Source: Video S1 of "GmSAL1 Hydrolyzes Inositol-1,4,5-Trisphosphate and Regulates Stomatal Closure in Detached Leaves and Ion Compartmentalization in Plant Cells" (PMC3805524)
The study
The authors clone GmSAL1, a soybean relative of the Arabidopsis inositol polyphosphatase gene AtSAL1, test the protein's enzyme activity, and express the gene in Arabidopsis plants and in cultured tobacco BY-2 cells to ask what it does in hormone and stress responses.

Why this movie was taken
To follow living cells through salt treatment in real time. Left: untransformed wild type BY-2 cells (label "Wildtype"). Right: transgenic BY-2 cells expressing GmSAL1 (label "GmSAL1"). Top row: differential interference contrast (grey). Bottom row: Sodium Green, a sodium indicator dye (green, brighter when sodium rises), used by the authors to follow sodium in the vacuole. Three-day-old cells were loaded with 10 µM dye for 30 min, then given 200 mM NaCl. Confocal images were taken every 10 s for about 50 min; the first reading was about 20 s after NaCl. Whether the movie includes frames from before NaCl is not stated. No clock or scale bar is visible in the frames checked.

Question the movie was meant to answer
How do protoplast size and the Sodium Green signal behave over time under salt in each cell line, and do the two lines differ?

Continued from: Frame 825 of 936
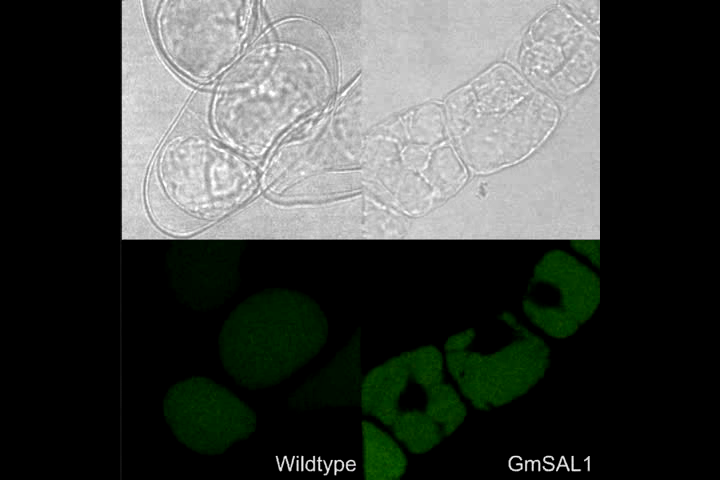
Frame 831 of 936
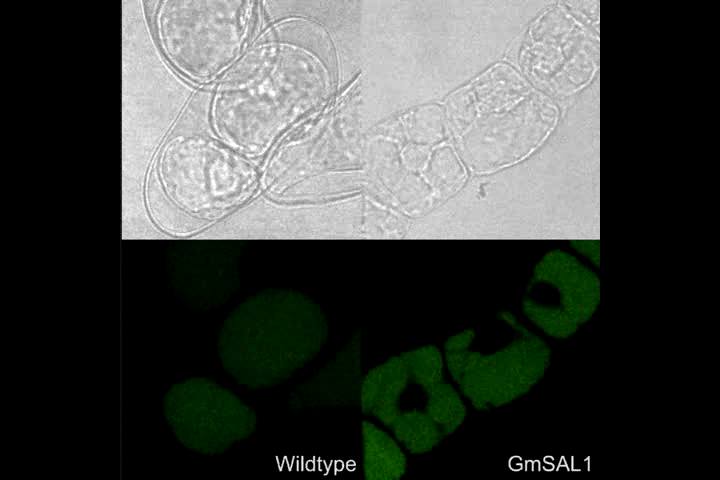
Cytoplasm keeps moving in the GmSAL1 cells while water balance holds in both lines, as expected if the movie spans the full 50 minutes and only about 19 s pass. In the middle cell, the nearly pinched-off vacuolar horn becomes a thinner but more continuous band, and a small dark spot inside the vacuole disappears. A dark cleft between two lobes of the lower cell also becomes less distinct. Strands or organelles have probably passed out of the optical section by actin–myosin streaming, though a small focus shift could contribute. The horn's quick reconnection again argues against local sodium loss.

The lower wild-type protoplast stays rounded and detached, and its new bent strand persists, so that strand was not a momentary fluctuation. The GmSAL1 protoplasts keep their corners against the shared cross-wall without further measurable refilling. Sodium Green remains brighter in GmSAL1 with no sustained rise in either line, so net sodium loading is unresolved over so short a time.

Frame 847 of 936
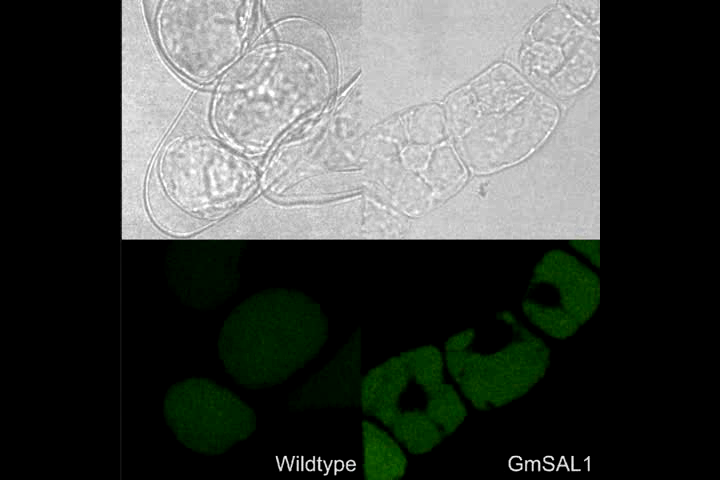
Cytoplasm is being reorganised in both lines while protoplast volume holds, over about 50 s if the movie spans the full 50 minutes. In the middle GmSAL1 cell, the vacuolar horn thickens at its base while the vacuole's main outline hardly moves, again fitting streaming rather than sodium gain or loss. In the uppermost cell, strands meeting in a branched junction beside a rounded, probably nuclear, region were already present and keep their positions throughout, so not all of the cytoplasm is moving at the same pace; some strands are stable for at least this long.

The wild-type interior is active too: in the lower protoplast, the bent, nearly closed strand opens and becomes more broken as nearby granules shift. Such remodelling, probably actin–myosin driven, suggests that this cell remains alive although it is plasmolysed and shows no refilling. The GmSAL1 protoplasts keep their corners at the shared cross-wall without further advance. Sodium Green stays brighter in GmSAL1, with no sustained change in either line.

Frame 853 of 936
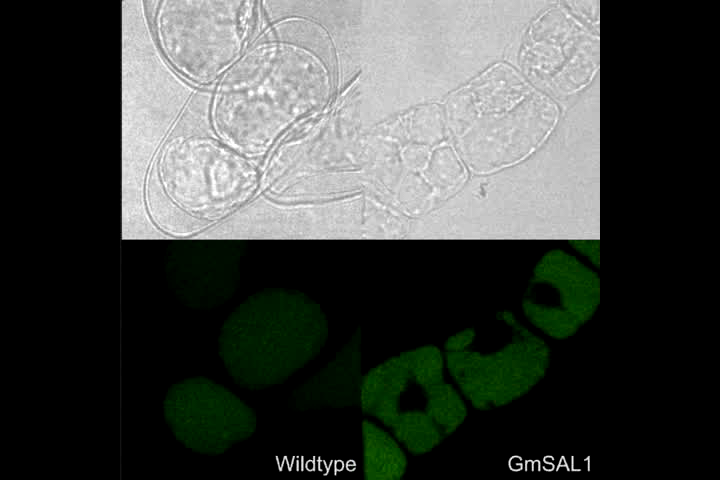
Cytoplasm keeps rearranging around the vacuoles in both lines while protoplast volume holds, as expected if the movie spans the full 50 minutes and only about 19 s pass. In the lower GmSAL1 cell, a curved boundary becomes clearer around the lowest vacuolar lobe early in the interval and persists, while the cell's outline and its sodium-reporting vacuole barely change. A thin cytoplasmic strand has probably moved into the optical section, though a small focus shift could also reveal it. Granules beside the middle cell's probable nucleus shift too, and the tip of one vacuolar horn becomes thinner.

In the lower wild-type protoplast, the bent strand again looks nearly closed, so the opening I described last time was not lasting and is weak evidence of remodelling. That protoplast stays rounded and detached, while the GmSAL1 protoplasts keep their corners at the shared cross-wall without advancing. Sodium Green stays brighter in GmSAL1 with no sustained change in either line, so net sodium loading remains unresolved.

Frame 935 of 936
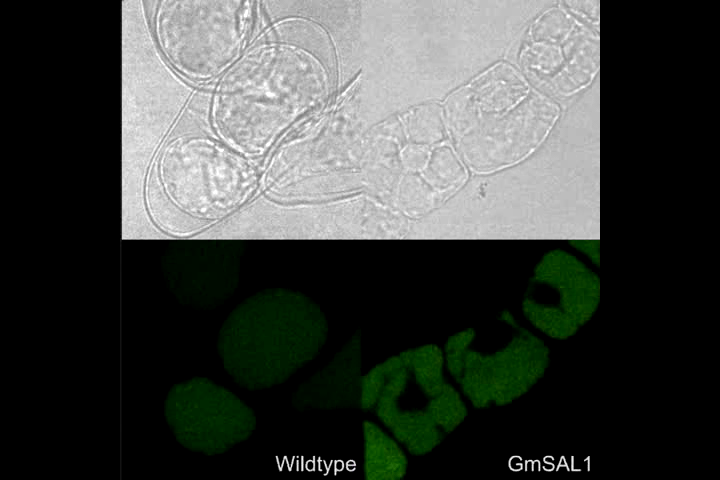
Cytoplasm is redividing the vacuole in GmSAL1 while protoplast volume holds, over about 4.4 minutes if the movie spans the full 50. In the lower cell, gaps in the Sodium Green signal appear midway through the interval and lengthen into a dark band setting off one vacuolar lobe, while strands around the probable nucleus sharpen in DIC. A sheet or strand of cytoplasm has probably moved into the section; with no matching shrinkage of the protoplast, sodium loss is a poor explanation, though focus could contribute.

The lower wild-type protoplast loses a small peak on its margin near the cross-wall, and its vacuole's edge smooths, completing its convex shape with no further shrinkage. Its bent strand breaks into separate bars and stays so, restoring some evidence for cytoplasmic remodelling.

The movie thus ends with wild type rounded and unfilled, and GmSAL1 largely refilled and brighter in Sodium Green. Signal gains over this last interval are slight, but the GmSAL1 vacuoles have brightened about threefold since the start, ending with larger sections. Concentration by water loss cannot explain that, so vacuolar sodium loading is a good candidate for what drew the water back, though the movie does not prove it.

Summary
BY-2 cells hold water through vacuolar solutes. External salt draws that water out, while sodium entry and vacuolar storage can help bring it back. The scan rhythm fits about 300 scans, or 50 minutes. Plasmolysis is probably under way at frame 1. By 6 min (frame 119), the middle and lower GmSAL1 vacuole sections have shrunk by about a quarter, with concave pockets at their shared cross-wall. They start growing again at about 8–9 min (around frame 160), regain their starting section by about 16 min (lower) and 21 min (middle), and level off at 1.1–1.3 times it after about 37 min (frame 691). The middle protoplast again meets its walls and corners, which persists to frame 935. The wild-type cells shrink to about 70% of their starting section, the larger one by about 24 min and the lower one by about 37 min, and round up without refilling.

Sodium Green rises in both lines: about threefold in GmSAL1 and about twofold in the two main wild-type cells. Two thirds of the rise in the middle GmSAL1 cell comes in the first 13 min (frame 237), before most of the refilling. Cytoplasmic strands keep rearranging in both lines.

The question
The movie answers partly. The volume difference is clear for the cells shown: both lines shrink, GmSAL1 refills (compare 119, 323 and 759), and wild type stays plasmolysed (573, 935). The sodium signals also differ: from about equal brightness at frame 1, the middle GmSAL1 cell is about 1.5 times as bright as the lower wild-type cell by frame 237 and still is at 935. Water loss could concentrate the dye enough to account for much of the wild-type rise, but the GmSAL1 vacuoles brighten while swelling, which supports added vacuolar sodium. It does not establish it, because dye loading and focus also affect brightness, and changes of about 10% come and go within each line. Only a few cells per line appear, in single optical sections, without a sodium-free osmotic control. The movie cannot show that GmSAL1's enzyme activity causes the difference.

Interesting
1. Wild-type detachment is local: the lower protoplast leaves its free end first, then slowly withdraws from a corner near the cross-wall, where a new margin shows by about frame 349. Membrane–wall attachments may differ in strength. The local pattern is fairly certain, the mechanism less so. Label plasma membrane and wall, look for Hechtian strands, and compare lines in mannitol.

2. GmSAL1 vacuoles are lobed around the nucleus and repeatedly redivided by strands (frames 377, 935), whereas wild-type vacuoles look nearly undivided. This could reflect cell stage, focal plane or altered actin; in other tobacco cells, lobes that look separate in one section join into a single vacuole in 3D [PMC1190192]. The lobing is clear, but a link to GmSAL1 is very uncertain. Take z-stacks with tonoplast and actin markers in stage-matched cells, with and without latrunculin.

3. Neighbouring cells differ in signal within each line: the lowest GmSAL1 cell is the brightest from frame 1 and stays so, while the uppermost wild-type cell ends about as dim as it began although its neighbours double. Dye loading, section depth or sodium handling could explain this. The variation is clear, its cause unknown. Use a sodium-insensitive reference dye and in-cell calibration across many cells.

